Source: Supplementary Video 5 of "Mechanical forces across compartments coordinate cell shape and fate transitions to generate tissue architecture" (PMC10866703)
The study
The authors examine how the hair follicle placode, a local thickening of the epidermis, takes shape in mouse embryos, using live imaging, laser ablation, genetics and modelling.

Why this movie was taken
It is one of the laser ablation tests of mechanical stress in the skin. Intact E14.5 embryos carry membrane-targeted Tomato (R26R mT/mG), so cell outlines appear bright in grey. Left panels: interfollicular epidermis; right panels: a placode. Top: the recording alone; bottom: the same with red outlines marking the ablated region (in the right panel it lies within the placode) and yellow arrows, computed by particle image velocimetry (PIV), giving magnitude and direction of tissue displacement relative to the last timepoint before the cut. Confocal imaging, 40x oil objective; ablation with a two-photon laser at 800 nm. One image per second for 40 s, ablation at 5 s; the printed clock runs 00:00 to 00:40. Scale bar 20 µm.

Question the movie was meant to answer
How does the tissue move after a laser cut within the placode and in the interfollicular epidermis, and how do the two compare?

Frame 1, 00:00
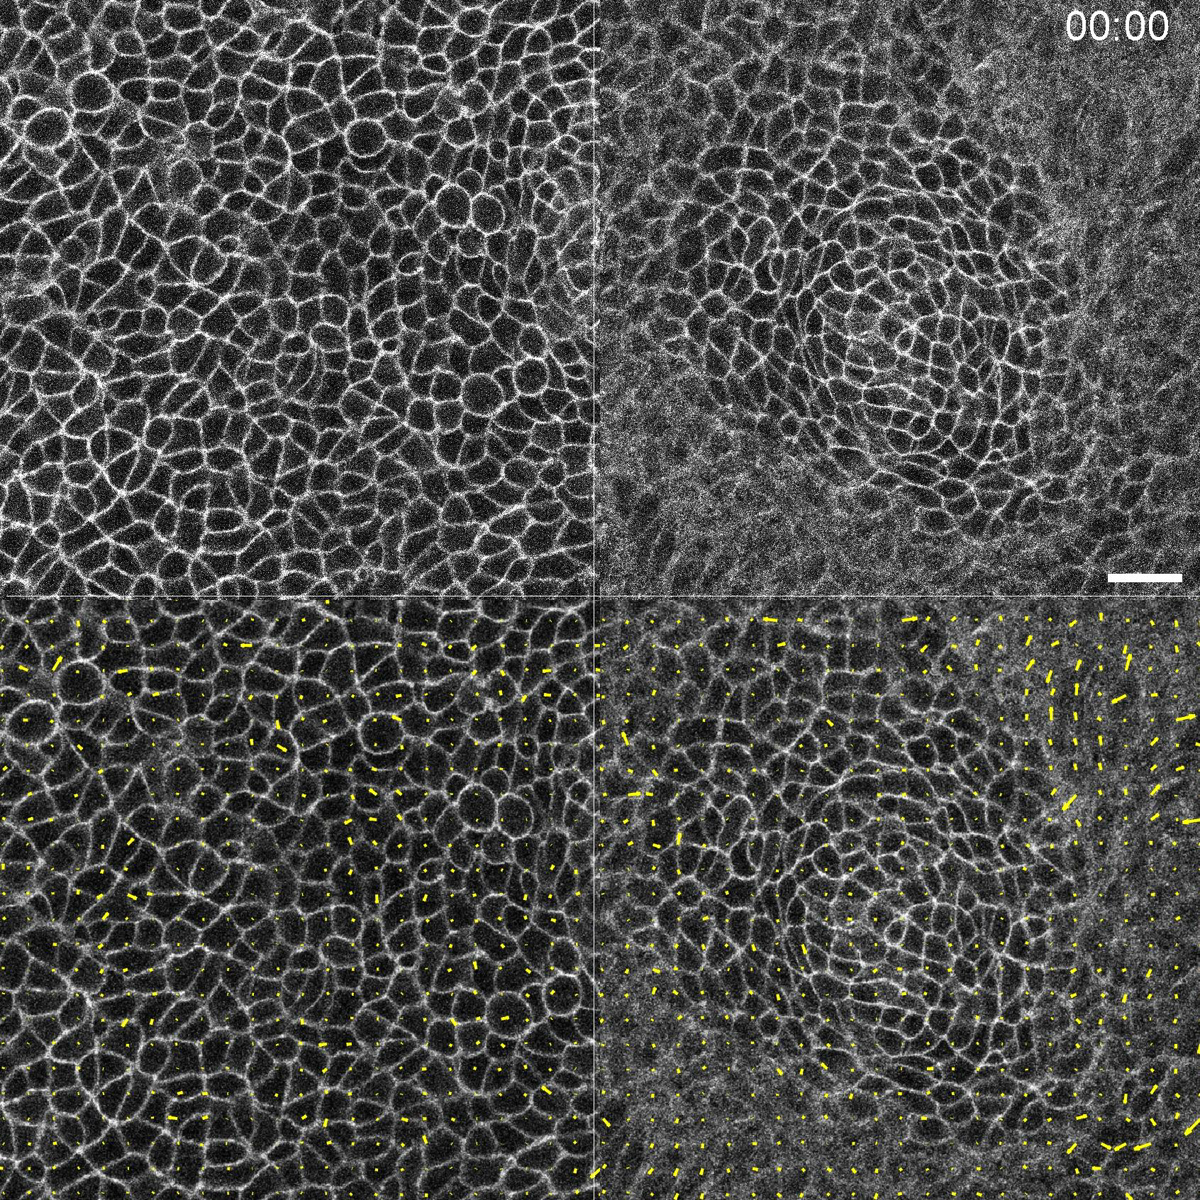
The embryonic epidermis is a cohesive sheet in which actomyosin tension, pulling through cell-cell adhesions, is balanced by neighbouring cells and by attachment to the basement membrane. At E14.5, local signals between epidermis and dermis set aside patches of this sheet as hair placodes, which thicken and bud into the dermis. Membrane Tomato outlines every cell but does not report force, so the laser supplies the test: once a patch is severed, stressed tissue should move within seconds, opening away from the cut if it was under tension or closing in if it was compressed. Early recoil speed also depends on viscous drag, so it gives relative stress only if drag is similar in both tissues.

Both tissues are still intact. The interfollicular cells form a continuous polygonal mosaic, and scattered large, round cells are probably in mitosis. The placode cells are smaller and tightly packed, ringed by cells elongated along its circumference, an arrangement that hints at anisotropic stress but cannot prove it. The grainy surroundings are probably dermis, since a budding placode lies below the neighbouring epidermal plane. Displacements within both epithelia are tiny and uncoordinated, giving the pre-cut baseline; the longer arrows outside the placode probably reflect poor tracking in weakly outlined tissue.

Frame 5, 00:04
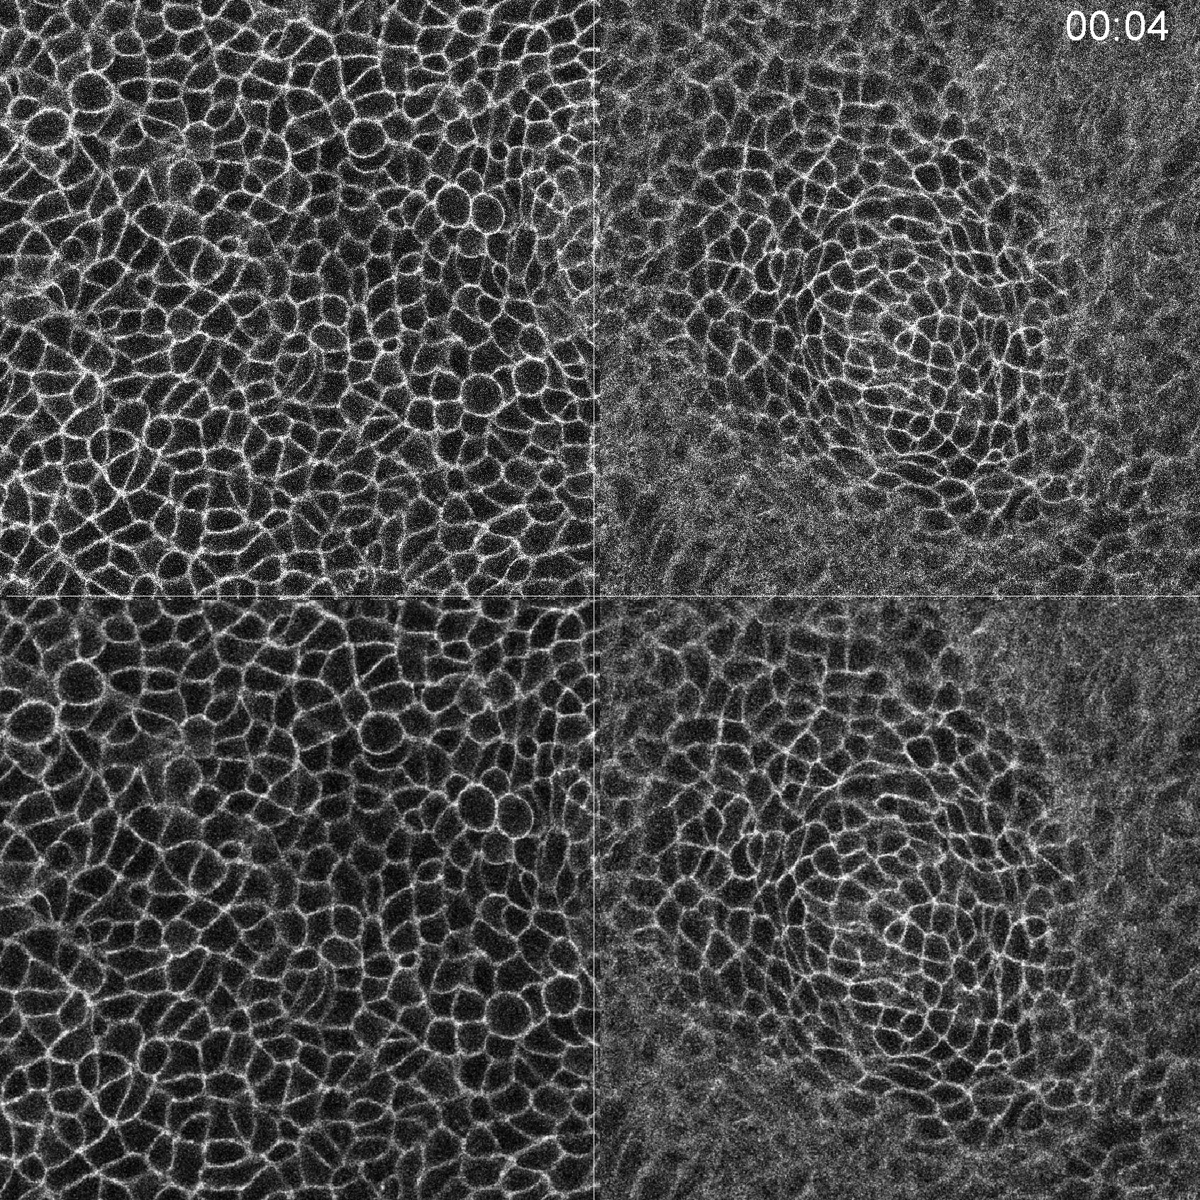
Neither tissue moved measurably in the four seconds before the cut. In both the interfollicular epidermis and the placode, the same cells keep their neighbours, outlines and positions, including the large round cells and the elongated cells ringing the placode. This fits forces that are balanced on this timescale, though a still tissue may carry high stress or almost none.

The displacement arrows are absent now, as expected if this is the reference image, the last before the cut, against which every other timepoint is compared. Real tissue drift should have made the earlier arrows shrink steadily toward this moment. Instead they stayed small and changed direction from second to second within both epithelia, and the longest ones, in the weakly outlined tissue beside the placode, were still there one second ago. That strengthens the earlier reading of tracking noise, so only coordinated movement centred on the cut should count as a mechanical response.

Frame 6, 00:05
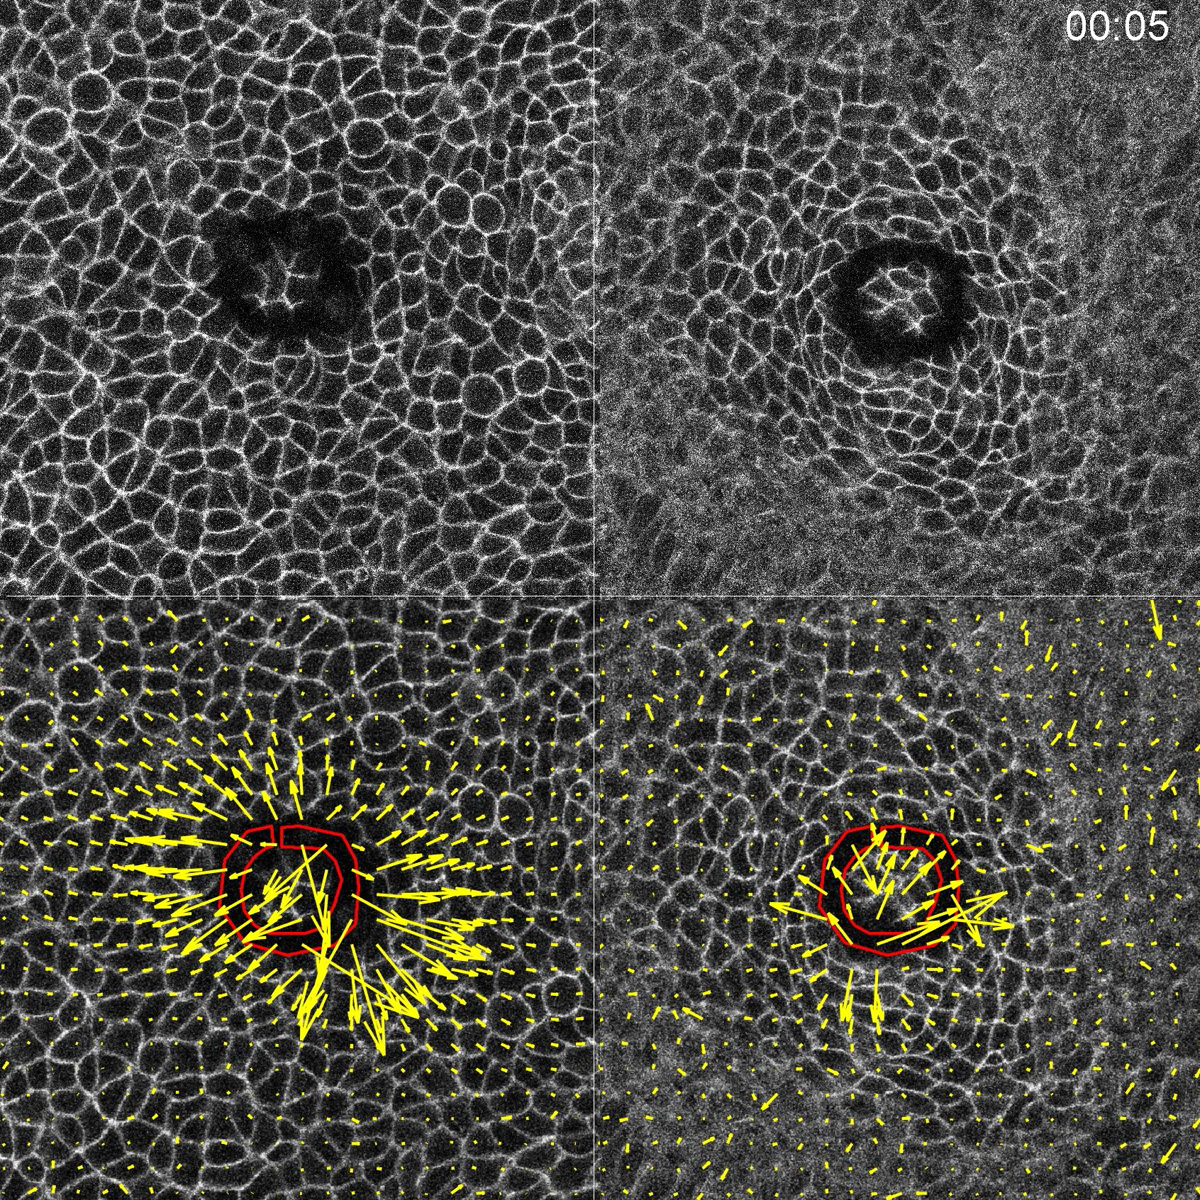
The interfollicular epidermis springs open within one second of the cut, showing that its cells had been pulling on one another. The laser has darkened a near-complete ring of cells, and the surrounding sheet jumps away from it by about 0.9 µm just outside the cut, fading to about 0.2 µm some 40 µm from its centre (the arrows exaggerate this roughly tenfold). Such immediate recoil fits release of stored elastic tension rather than newly assembled actomyosin. It reaches about 1 µm sideways but only 0.2 µm directly below, so tension, resistance or severing is uneven.

The placode, cut in a ring of the same size, makes a real but much smaller jump, about 0.3 µm on average and mostly below the cut. That suggests lower tension, though greater stiffness, drag or incomplete severing could also limit recoil. Dark rings alone do not prove severing, since bleaching contributes.

Both isolated islands shift mainly as blocks, by about 0.7 to 0.8 µm: down and left in the interfollicular epidermis, up and to the right in the placode. Each moves toward a side where its surroundings recoil little, as if still attached and pulled there. Only the rim of the interfollicular island also draws in, by a few per cent.

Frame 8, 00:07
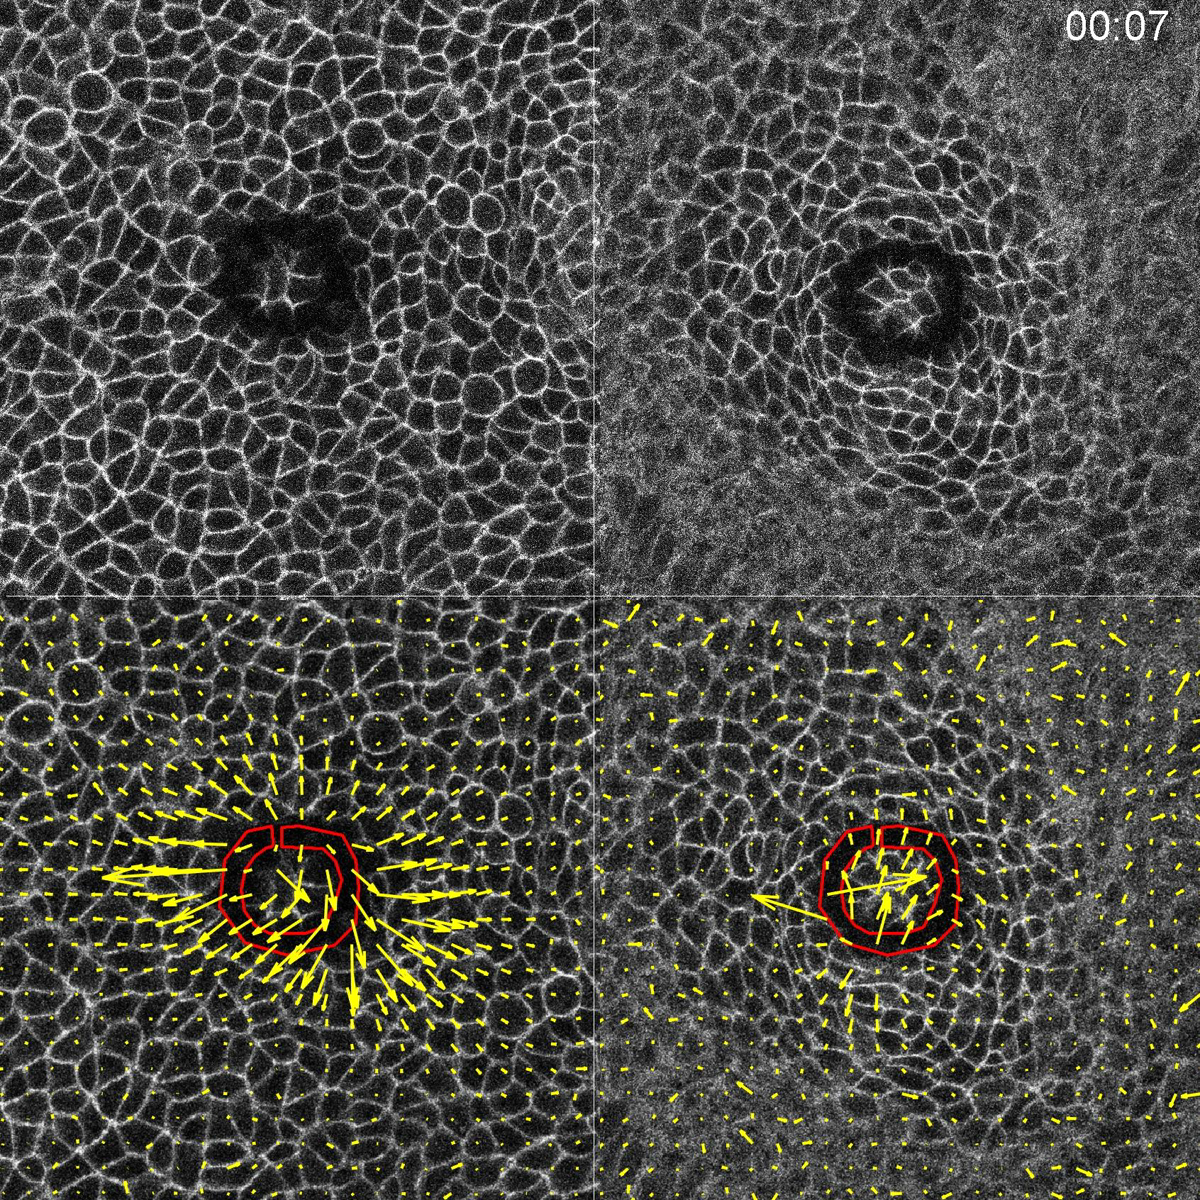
The interfollicular epidermis has finished its fast recoil and even given a little back. Arrows measure total displacement since before the cut, so continued opening would lengthen them. Instead the sheet beside the wound has eased from about 0.9 to 0.7 µm, while keeping its outward pattern. The stored tension that could be released quickly was therefore spent within about a second. The small return may be elastic resistance from the surroundings, or collapse of a transient laser-made bubble; it is too slight and too early to be active closure. Displacement remains weaker above than at the sides, and weakest below.

The placode has not caught up. Its surrounding cells have also slipped back slightly, to about 0.2 µm, so no large recoil was merely a second or two late. Low tension, greater stiffness or a much slower response remain possible. The few long arrows at its cut edge change place and direction each second, so they are probably mistracking. The placode island stays displaced up and to the right. The tissue around it does not share that movement, so it is not drift; a surviving attachment on that side is more likely. The interfollicular island likewise keeps its shift down and to the left.

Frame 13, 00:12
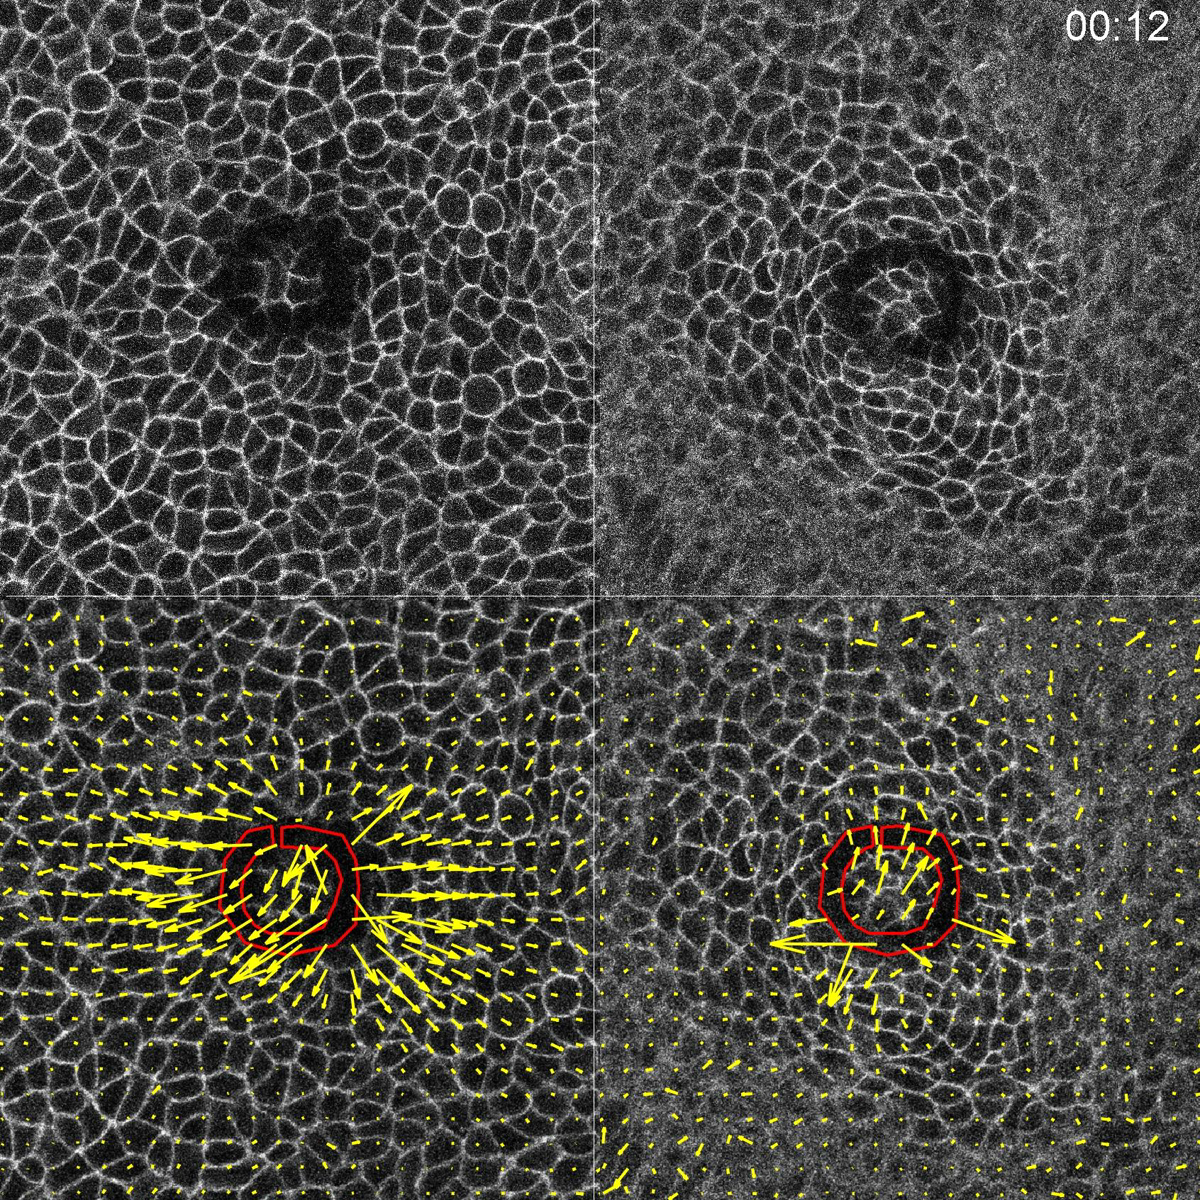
The interfollicular epidermis has begun a slow phase after its recoil. The sheet on either side of the wound creeps a little further outward, by about 0.1 to 0.2 µm in five seconds, while tissue above and below does not. A fast jump followed by creep is typical of a viscoelastic tissue, probably as cell cortices, junctions and basal attachments yield under the redistributed load. The opening therefore remains anisotropic, which could reflect oriented tension, uneven resistance or uneven cutting. The cells around the wound keep their neighbours, and nothing indicates active closure.

The placode shows no delayed opening yet. Its surroundings slipped back a little further until about 00:10 and now stand where they did at 00:07, about 0.2 µm outward on average and most displaced below the cut. That small outward offset suggests weak residual tension rather than compression strong enough to close the cut in. The placode island remains displaced upward as a unit, farther than the cells above it. Such a shift is expected if the island is still attached, and pulled, on that side, and the rest of the tissue shows no matching drift. The interfollicular island has also held its shift since the cut, although some of its arrows are inconsistent where membrane signal was lost.

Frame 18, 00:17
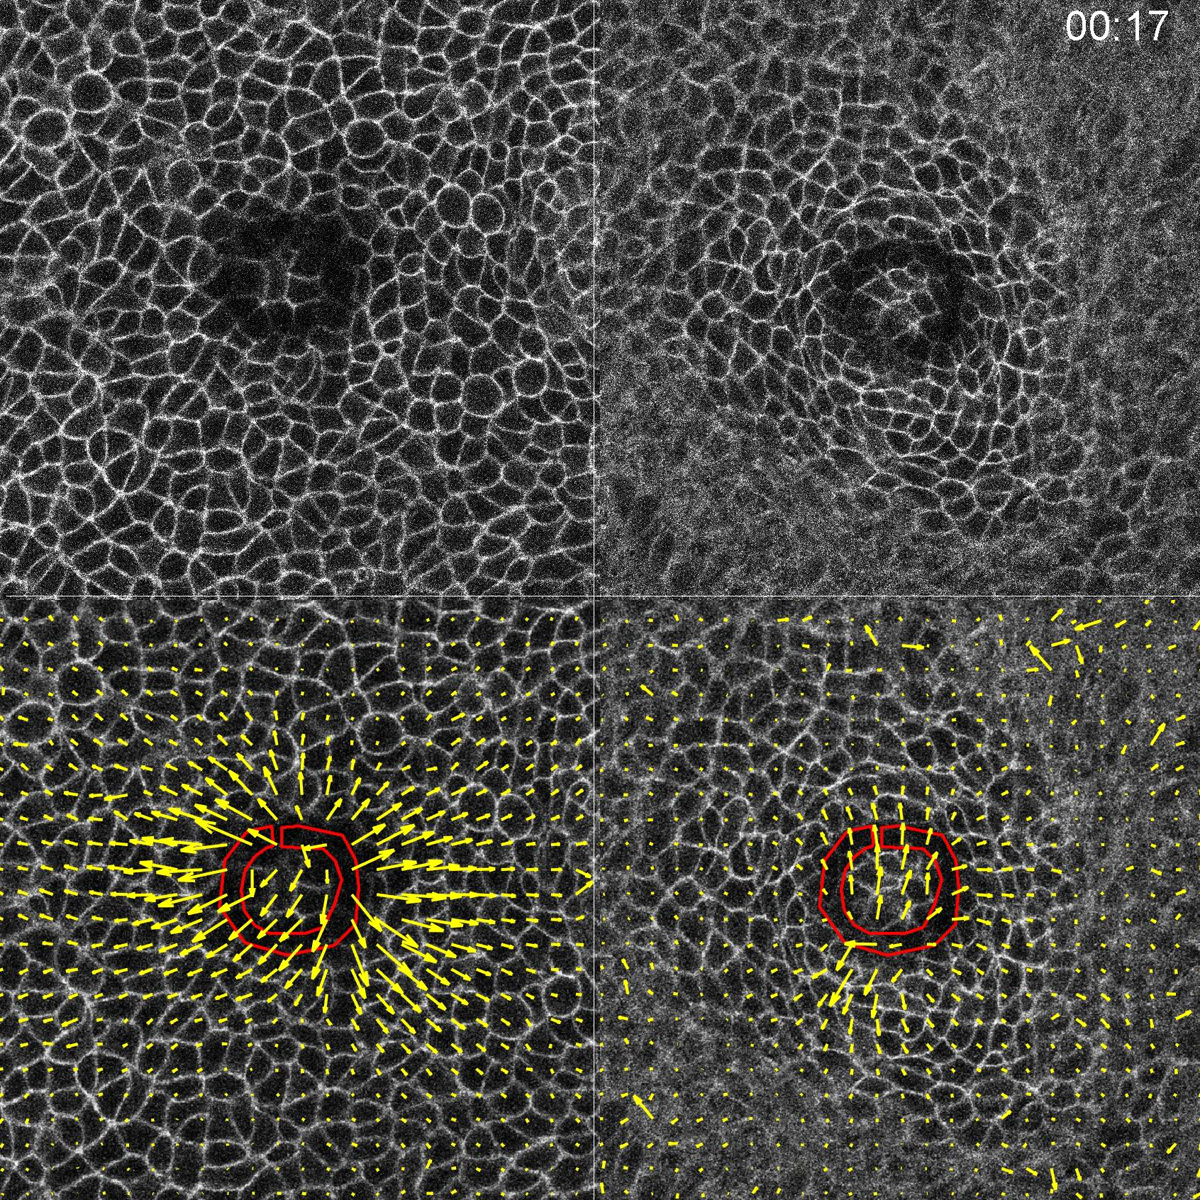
The interfollicular epidermis is still redistributing its load, and the slow phase has spread to the tissue above the wound. Cells there have moved outward by a further 0.15 µm or so, and more distant cells have begun to move, while those at either side of the wound have eased back slightly. The opening is therefore more nearly radial, though still longest sideways and least below. Uniform embryo drift could not lengthen the upward displacements without shortening the downward ones, so this favours viscoelastic yielding.

The placode has now started a slow opening of its own. Displacement around its cut has risen from about 0.2 to 0.3 µm and appears on most sides, strongest below, so its cells carry some tension that is released slowly. Its longest cut-edge arrows have vanished, confirming mistracking. Its island stays displaced upward.

Faint outlines are returning within both darkened rings, arranged much like the cells that were there before the cut. Many ring cells were therefore probably bleached rather than removed, their membranes refilling with Tomato, and the dark band is not simply an open gap. Incomplete severing thus becomes more likely in both tissues. The interfollicular island keeps its shift down and to the left.

